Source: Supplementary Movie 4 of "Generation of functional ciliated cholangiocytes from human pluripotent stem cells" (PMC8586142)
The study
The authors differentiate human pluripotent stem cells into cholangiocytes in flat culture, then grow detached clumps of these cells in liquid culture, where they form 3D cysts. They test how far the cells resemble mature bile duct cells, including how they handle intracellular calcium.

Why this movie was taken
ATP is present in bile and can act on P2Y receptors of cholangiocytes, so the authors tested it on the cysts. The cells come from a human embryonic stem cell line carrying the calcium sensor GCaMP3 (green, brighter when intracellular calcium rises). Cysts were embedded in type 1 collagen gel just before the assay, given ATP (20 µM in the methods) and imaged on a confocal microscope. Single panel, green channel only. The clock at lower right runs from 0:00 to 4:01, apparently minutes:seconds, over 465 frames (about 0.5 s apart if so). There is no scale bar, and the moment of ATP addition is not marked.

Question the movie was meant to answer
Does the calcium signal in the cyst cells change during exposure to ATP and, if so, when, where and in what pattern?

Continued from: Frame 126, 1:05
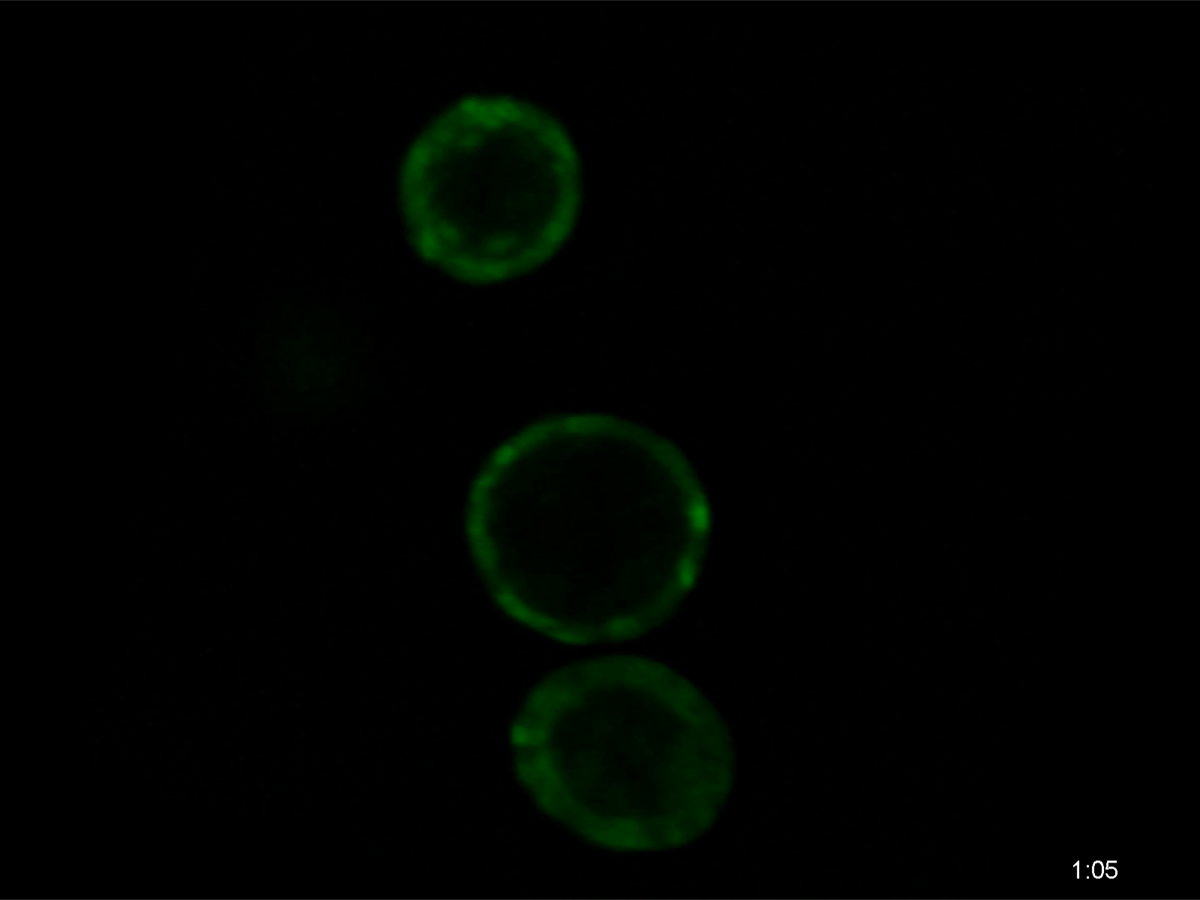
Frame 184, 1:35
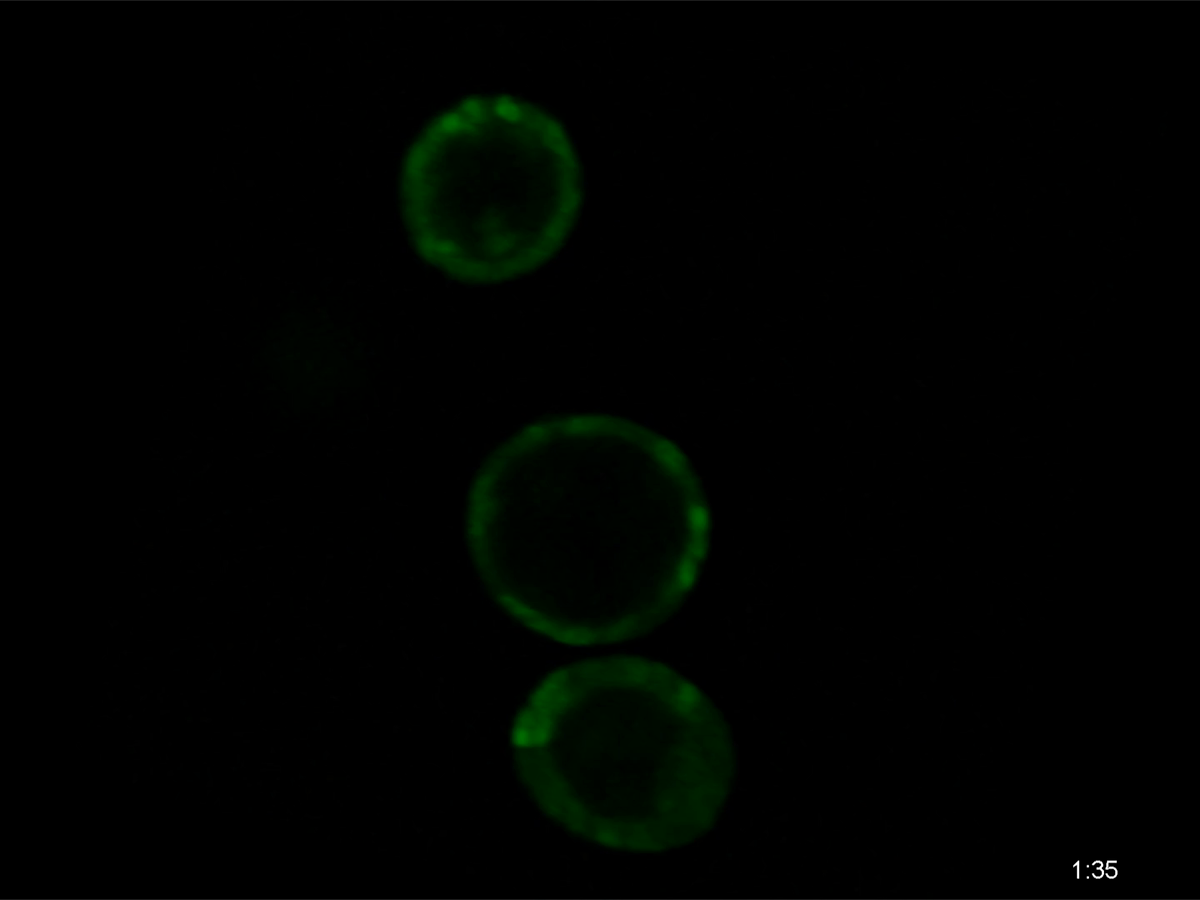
Cholangiocytes have moved from a shared calcium wave to scattered, asynchronous transients: while most of each wall stays low, separate cells or small groups raise GCaMP3 at different times and fall again. In the middle cyst, patches rise in turn around much of the wall between about 1:10 and 1:30, and most have faded by 1:35. Their rough order along one flank could reflect slow relay, but dim gaps between them and the lack of a continuous front favour local release at staggered times.

In the lowest cyst, the unit opposite the first responders nearly reaches baseline, then brightens again by 1:30 and, by 1:35, stands with its adjoining wall against a sharp border. This repeat strengthens the case for oscillation, probably cycles of IP3-driven release and store refilling with ATP still present, though a regular rhythm is not shown.

Spots also shift in the uppermost cyst. Two first-side spots in the middle cyst stay high throughout, so sustained calcium or higher sensor content remains possible there. No cyst visibly swells.

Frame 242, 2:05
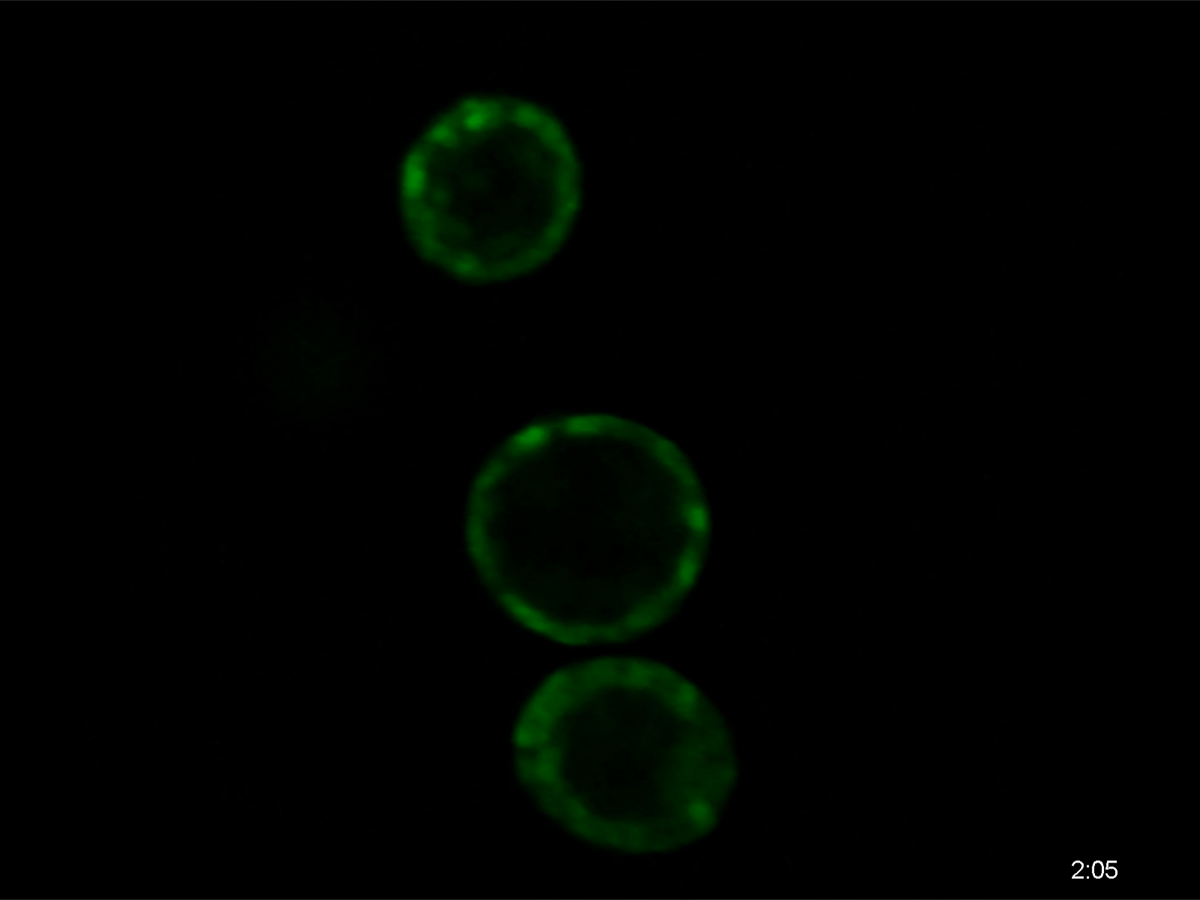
Cholangiocytes become more active again a minute and a half after the first response, through many local calcium transients rather than a new wave. Averaged around each wall, GCaMP3 had settled to about 1.1 to 1.25 times rest by 1:35 and climbs to roughly 1.4 to 1.75 times by 2:05. Some cells are now clearly repeating. In the lowest cyst, the unit opposite the first responders falls almost to its resting level by 1:45, then brightens again by 1:55. Far-side patches in the middle cyst that peaked near 1:30 drop to rest by 1:40 and return near 2:00, about 30 seconds later. This strengthens the case for oscillation, probably repeated IP3-driven release and store refilling, although too few cycles are visible to call it regular.

By 2:00, wall beyond the lowest cyst's sharp border also lights up, with a thin dim line between the two units. Its delay of about five seconds allows weak relay across the border, but independent firing is equally possible, since separate patches elsewhere in that wall brighten too.

Activity in the uppermost cyst moves among scattered units. The middle cyst's two first-side spots fluctuate but stay above their neighbours, so varying calcium probably contributes alongside any difference in sensor content.

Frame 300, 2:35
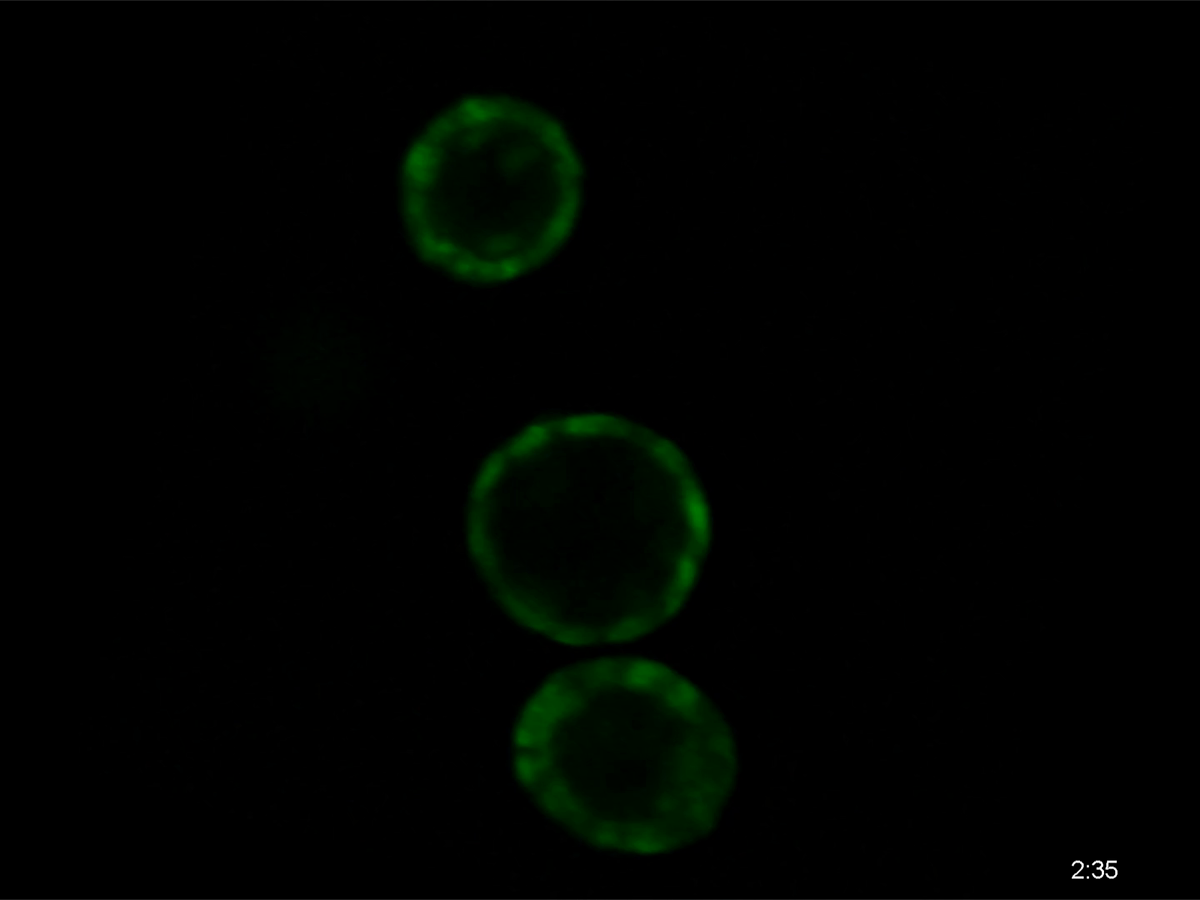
Cholangiocytes sustain asynchronous calcium transients two minutes into the response, and individual cells now add cycles. In the lowest cyst, the repeating unit opposite the first responders dims by 2:10, brightens at 2:15, weakens, and is high again at 2:25 to 2:30. Its peaks fall roughly 10 to 20 seconds apart, so I now read this cell as oscillating, though irregularly. Receptors there are evidently not fully desensitised, and stores probably refill between releases.

Other cells in that cyst fire briefly: one near the lumen flares at 2:25 and is gone by 2:30, when another on the first-responding side flares and then fades by 2:35. Their immediate neighbours do not follow as a front, which favours cell-autonomous release over effective coupling.

In the middle cyst, two far-side patches wax and wane. Both first-side spots persist, and by 2:35 the signal at one extends into adjoining wall, suggesting local recruitment. Activity keeps shifting around the uppermost cyst. No shared wave returns.

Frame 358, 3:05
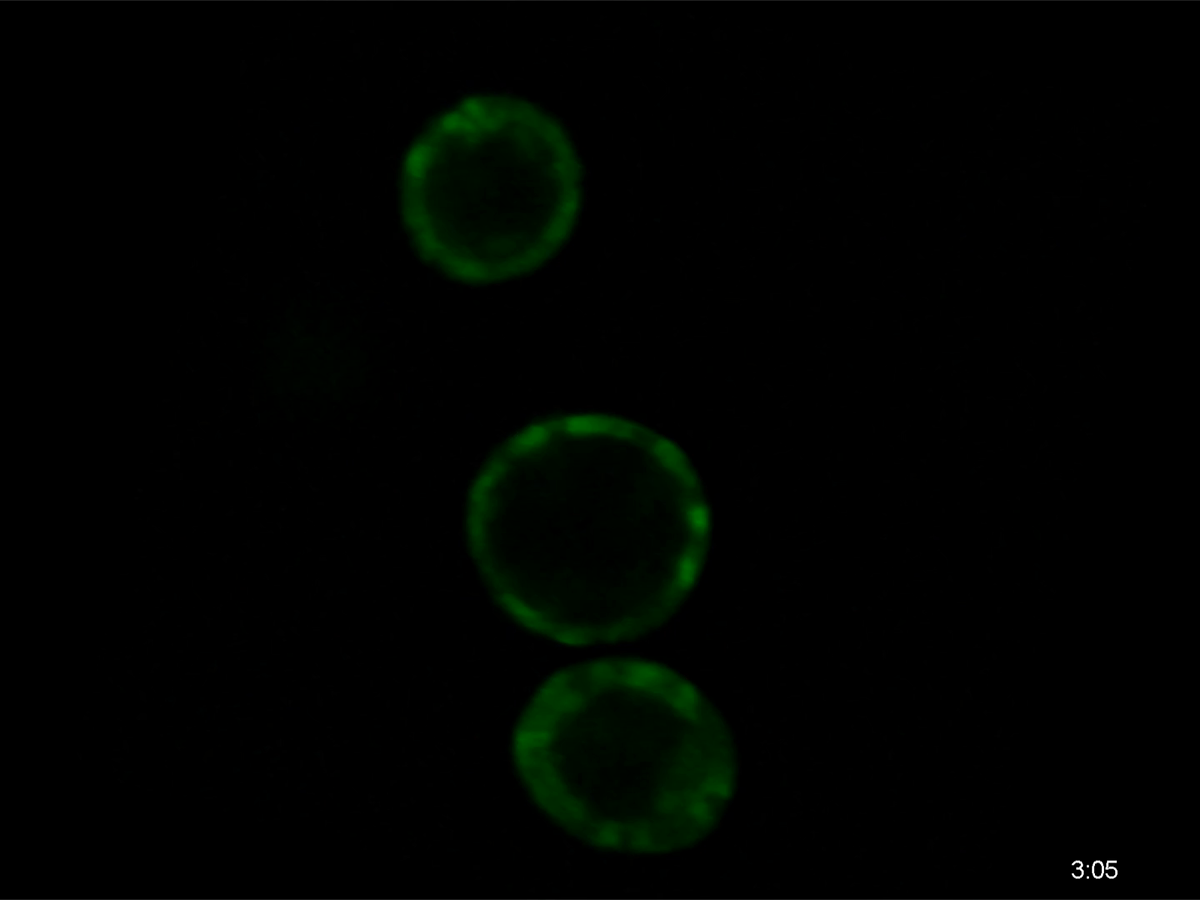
Cholangiocytes keep up asynchronous calcium oscillations two and a half minutes into the response, with little sign that neighbours entrain each other. In the lowest cyst, the two units on either side of the thin dim line are both raised at 2:35, but by 2:45 the one beyond the line has returned to rest while the repeating unit stays bright. That unit remains high through 2:55, dips at 3:00 and rises again by 3:05. This separation weakens my earlier suggestion of relay across that border.

A far-side patch in the middle cyst peaks near 2:40, dims and returns by 2:50, so short cycles are not confined to one cell. On the first-responding side, the wall between the two persistent spots brightens at 2:45 but falls by 2:50, leaving both compact again. Any recruitment there was brief, and active cells on both sides did not sustain it.

The uppermost cyst still shifts its active patches, but one unit, at the place that responded first, keeps nearly regular time: it has peaked near 1:17, 1:44, 2:06, 2:26 and 2:46, roughly every 20 to 27 seconds, without the rest of the ring following. A cell can thus have a rhythm of its own. Continued cycling suggests that IP3 production persists and stores refill, probably with ATP still present.

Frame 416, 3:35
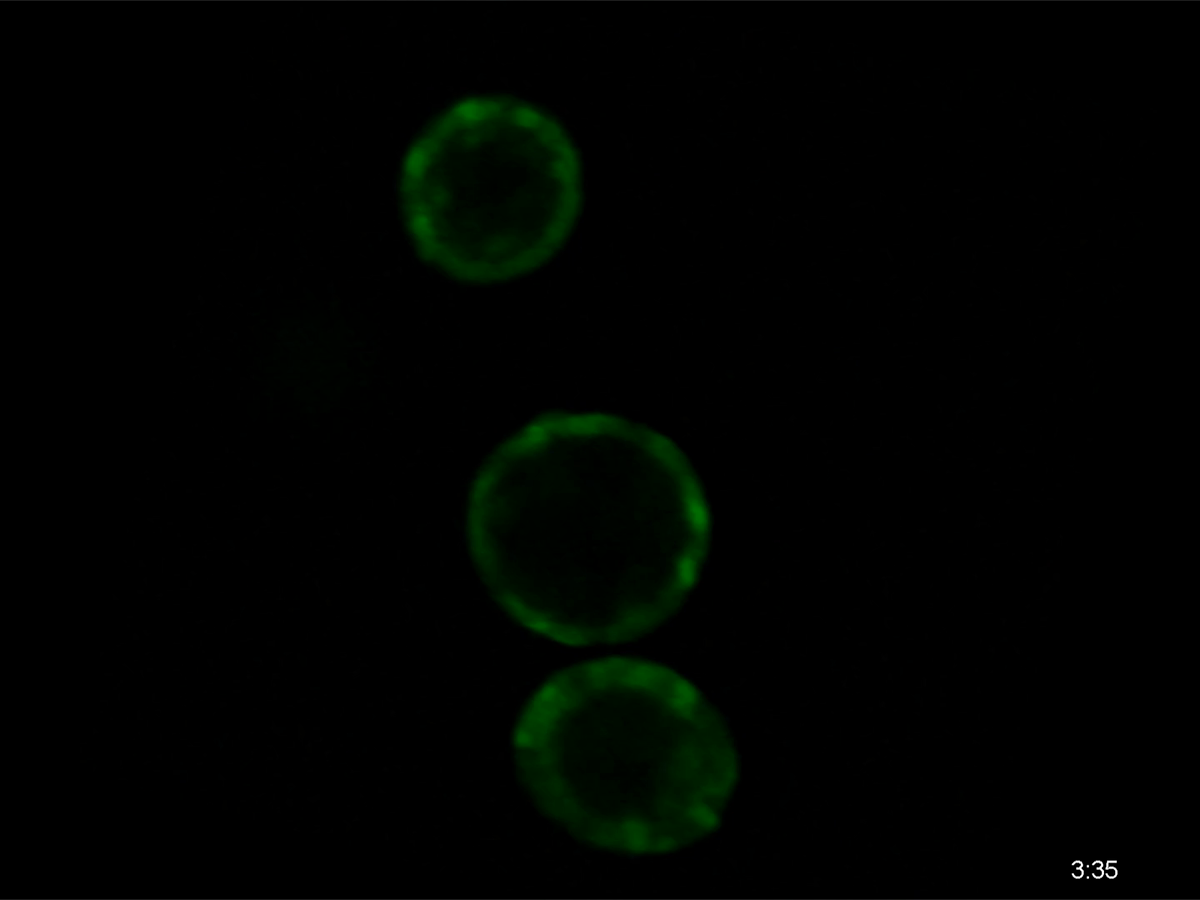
Cholangiocytes keep oscillating asynchronously three minutes after the first response, mostly as small local transients. In the lowest cyst, the wall beyond the thin dim line brightens again around 3:15 while the repeating unit is also raised. By 3:26 that wall has dimmed, yet the repeating unit is bright and holds a sharp border through 3:35. The two can thus be active together or apart, which fits independent cycles better than obligatory relay. On the opposite side, small units light up by 3:30, and a neighbouring outer spot stands out by 3:35, so local spread remains possible there.

In the middle cyst, a far-side patch peaks near 3:15 and fades by 3:26. The wall between the two persistent first-side spots brightens near 3:20, then falls by 3:30. It has now done this more than once, so it may be an intermediate cell with its own rhythm rather than spillover from its neighbours.

In the uppermost cyst, a far-side spot flares at 3:15, followed by others along that flank. Stores evidently still refill; no visible swelling accompanies this.

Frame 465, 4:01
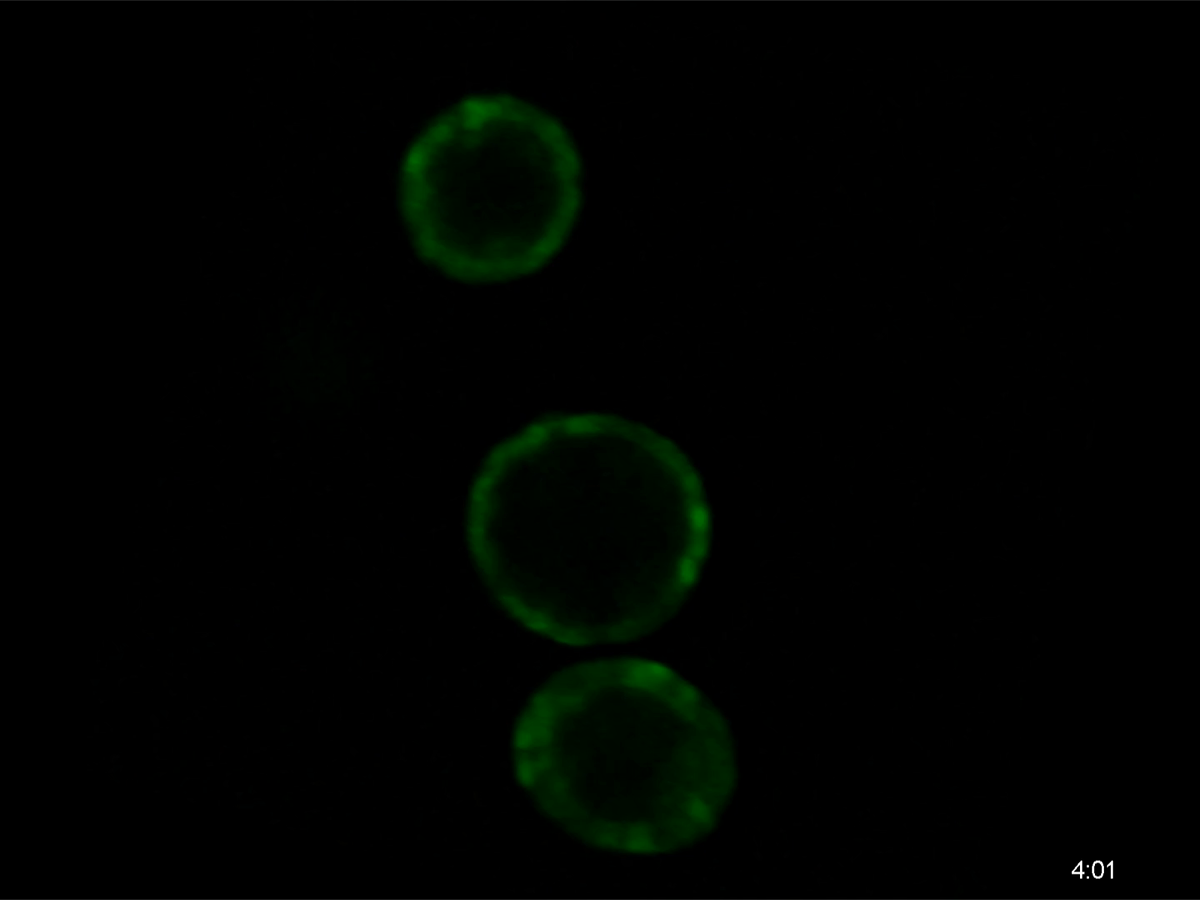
Cholangiocytes are still producing asynchronous calcium transients when the recording ends, about three and a half minutes after onset. In the lowest cyst, the wall beyond the thin dim line brightens by 3:40. A compact patch further along peaks at 3:44 and fades by 3:48, when a separate unit on the first-responding side flares and is gone by 3:53. By 4:01 both sides of the dim line are raised again. The 3:40 to 3:44 sequence could be a short local relay, but the distant flare suggests independent firing.

In the middle cyst, a far-side patch peaks near 3:48 and fades by 3:57; the two first-side spots persist. Activity in the uppermost cyst rises along one flank, then softens by 4:01.

The movie therefore shows a near-synchronous, staggered first response, recovery that was almost complete in the lowest cyst, then local oscillations that still hold the walls about 1.2 to 1.5 times above rest. Cyst size stays the same to within about two per cent, but these few minutes may be too short for secretion to show as swelling. The pattern fits ATP-driven IP3 release with store refilling, but without a vehicle control or P2Y blocker here, the receptor remains an inference.

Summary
Stem-cell-derived cholangiocytes form three hollow cysts whose walls report cytosolic calcium through GCaMP3. The cells stay at a low, even resting signal from 0:00 to about 0:33. A one-frame jolt of two cysts at 0:32 probably marks fluid addition. From 0:34, cells mainly on the same side of all three cysts raise calcium, and the response travels both ways round each wall as patches with skipped stretches. The uppermost cyst is fully recruited by about 0:40, and the last short stretch of the middle cyst starts at about 0:42 and peaks near 0:49. Each cyst peaks at about four times rest near 0:43 and has lost half of that rise by 0:52 to 0:56. The lowest cyst is almost back to rest by 1:10. Single cells fire a second time from about 0:44 in the lowest cyst and 0:56 in the middle one. Local, asynchronous transients become more frequent after 1:40 and continue to 4:01 without visible swelling. The likely mechanism, known from other cholangiocytes (PMC6321159), is ATP acting on P2Y receptors and IP3-driven release from the endoplasmic reticulum, then clearance by pumps and cycles of refilling. The movie shows the calcium changes, not these molecular steps.

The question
Yes, calcium in the cyst cells changes, and the movie shows clearly when and where. It is low at 0:00 and 0:30, rises from 0:34, occupies most of the walls by 0:39 and essentially all by 0:42, is falling in early responders by 0:44 and everywhere by 0:52, and persists as local transients at 1:35 and through 4:01. The pattern is a staggered, near-synchronous first response followed by unsynchronised oscillations: mostly irregular, though one unit in the uppermost cyst repeats about every 20 to 27 seconds. Attribution to ATP is only partly answered. The response begins about two seconds after the jolt, which fits ATP arriving but also leaves a mechanical effect of fluid addition open. The companion ATP movie on plated cysts shows a similar sweep across separate colonies, and the TUDCA movie a slower, more uneven rise, so the response differs with preparation and stimulus; neither is a vehicle control. P2Y involvement is untested here.

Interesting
First, the earliest sectors of the three separate cysts point within about 30 degrees of each other, and each wall takes about seven to eight seconds to be recruited, ending on the opposite side. This probably traces ATP diffusing through the gel, with unequal cell sensitivity causing the skips; I am fairly confident. In the thick-walled lowest cyst the outer face usually rises about half a second before the inner, whereas mature cholangiocytes are described as starting signals apically (PMC6321159); blur limits this. ATP with a fluorescent tracer, apyrase, gap-junction blockers and polarity staining would test both points.

Second, two units in the lowest cyst meet at a sharp border and are active together or apart (1:35, 2:45, 4:01), and during the later transients cells more than about 25 degrees apart around a wall show almost no correlation. This suggests weak functional coupling, with moderate confidence. Dye transfer, connexin staining and uncaging IP3 in one cell would test it.

Third, two spots in the middle cyst stay brighter than their neighbours from the first response to the end (0:49, 1:35, 4:01). They were about a fifth brighter at rest, but later average two to nearly three times their own rest while adjoining wall stays near 1.4. More sensor alone is therefore unlikely, and sustained calcium entry or slow clearance is the better guess, with moderate confidence. A ratiometric sensor, calcium-free medium and cell-type staining afterwards could decide.

